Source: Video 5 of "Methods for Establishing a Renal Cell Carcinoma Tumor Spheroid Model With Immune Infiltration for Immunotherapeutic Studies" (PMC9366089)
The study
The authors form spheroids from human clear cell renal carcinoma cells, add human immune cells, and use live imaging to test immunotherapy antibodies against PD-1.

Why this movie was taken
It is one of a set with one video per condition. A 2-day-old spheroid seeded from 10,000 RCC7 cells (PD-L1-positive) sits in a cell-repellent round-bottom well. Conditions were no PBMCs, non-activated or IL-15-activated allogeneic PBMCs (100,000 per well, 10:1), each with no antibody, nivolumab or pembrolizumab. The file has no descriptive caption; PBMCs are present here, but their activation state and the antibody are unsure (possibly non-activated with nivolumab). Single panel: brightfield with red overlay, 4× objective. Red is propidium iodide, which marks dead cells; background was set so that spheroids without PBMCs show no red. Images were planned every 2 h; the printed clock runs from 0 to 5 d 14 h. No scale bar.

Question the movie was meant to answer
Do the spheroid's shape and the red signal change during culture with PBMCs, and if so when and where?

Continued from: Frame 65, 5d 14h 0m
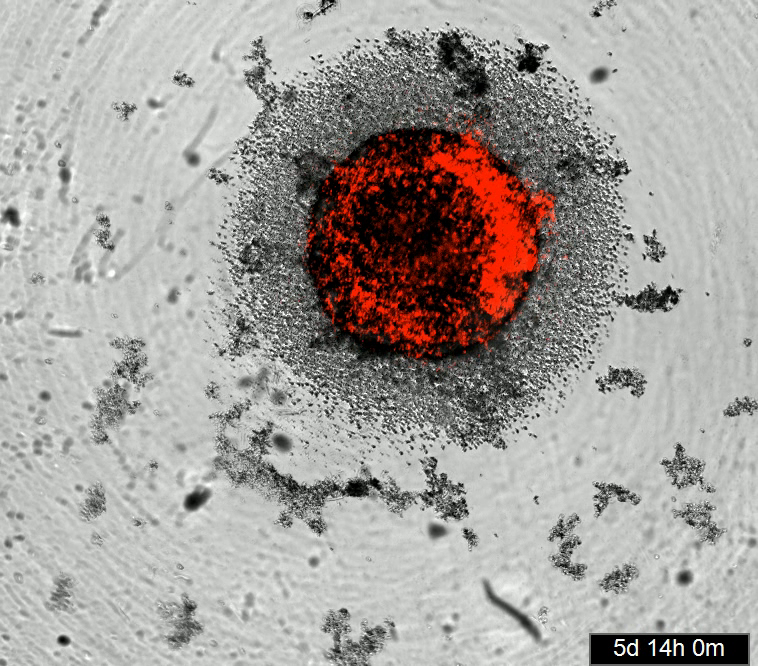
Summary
RCC7 tumour cells, held together by adhesion, form a spheroid in a repellent well, and PBMCs settle around it as a collar within hours. Propidium iodide reports failed membranes, so the movie follows late death. A few cells were labelled at the start, more by 4–12 h, and after a pause death climbed along one side to cover about 10% of the projected tumour by 1d 12h. It ringed the margin by 3d 14h (about 35%), reached the central projection from about 3d 22h, and ended as a dense flank band with scattered label elsewhere (about 55%) at 5d 14h. PBMC attack is the likeliest cause; NK cells and memory T cells could act early and newly primed allogeneic T cells later, but no killing contact was resolved. In colon tumour spheroids, allogeneic T and NK cells do enter and kill within two days (PMC6417026).

The spheroid rounded and narrowed by about 12% by 2d 4h, then widened by about 12%, and never fell apart. It also shifted through the collar, turned and probably rolled, carrying dead regions with it. The PBMCs clumped, linked and partly dispersed, mostly without label.

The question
Yes, both change, and the movie shows when and where clearly. The spheroid compacts between 0d 0h and 2d 4h, becomes rounder, then widens from about 2d 20h to 5d 14h while staying whole. Label rises from 0d 2h, is one-sided at 1d 12h, circles the margin at 3d 14h, spreads over the centre from 3d 22h and is heaviest on one flank at 5d 14h. Some redistribution is movement: a turn of about 15 degrees between 2d 4h and 2d 20h, and a small roll between 4d 14h and 4d 18h, when the plate was probably handled. The dip in label at 4d 18h and its return at 4d 20h are probably not cell biology.

The cause is answered only partly. Two wells of the same set that show no PBMCs stay almost unlabelled, so death on this scale goes with the PBMCs. They also compact and later widen by about 5–6%, so compaction and part of the widening need no immune cells. Another PBMC well was mostly labelled by 16 h and lost its smooth edge, whereas two others progressed slowly like this one. That fits non-activated PBMCs here, but the files carry no captions, the dye does not identify cell type and each is one well, so no PD-1 effect is shown.

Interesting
1. Death stays lopsided although PBMCs surround the tumour, and two other slowly progressing PBMC wells are lopsided too. An early killing focus may recruit more effectors, that flank may be more vulnerable, or rolling may gather dead surface on one side. The asymmetry is certain, its cause is not. Labelled CD8 and NK cells with a caspase reporter, imaged in 3D across replicate wells with a surface mark to track rolling, would test this; depleting each subset would show who kills.

2. The spheroid widens while its cells die, about twice as much as the PBMC-free spheroids do, yet keeps its edge. Continued growth could explain the shared part; swelling, loosened junctions or PBMC entry could explain the rest. I am fairly sure of the widening, but the comparison rests on single wells. Sections stained for CD45, E-cadherin, N-cadherin, collagen and Ki-67 would separate these options.

3. PBMC clumps touched the tumour around 4d 18h–4d 22h without a matching local burst of death, while most of the collar stayed unlabelled. The clumps may be inactive or rich in monocytes, killing may be delayed, or the disturbed plate may simply have moved them. Confidence is low, because dim label may be hidden. Staining recovered clumps for CD14, CD69 and CD107a, with a PBMC-specific viability dye, would help.

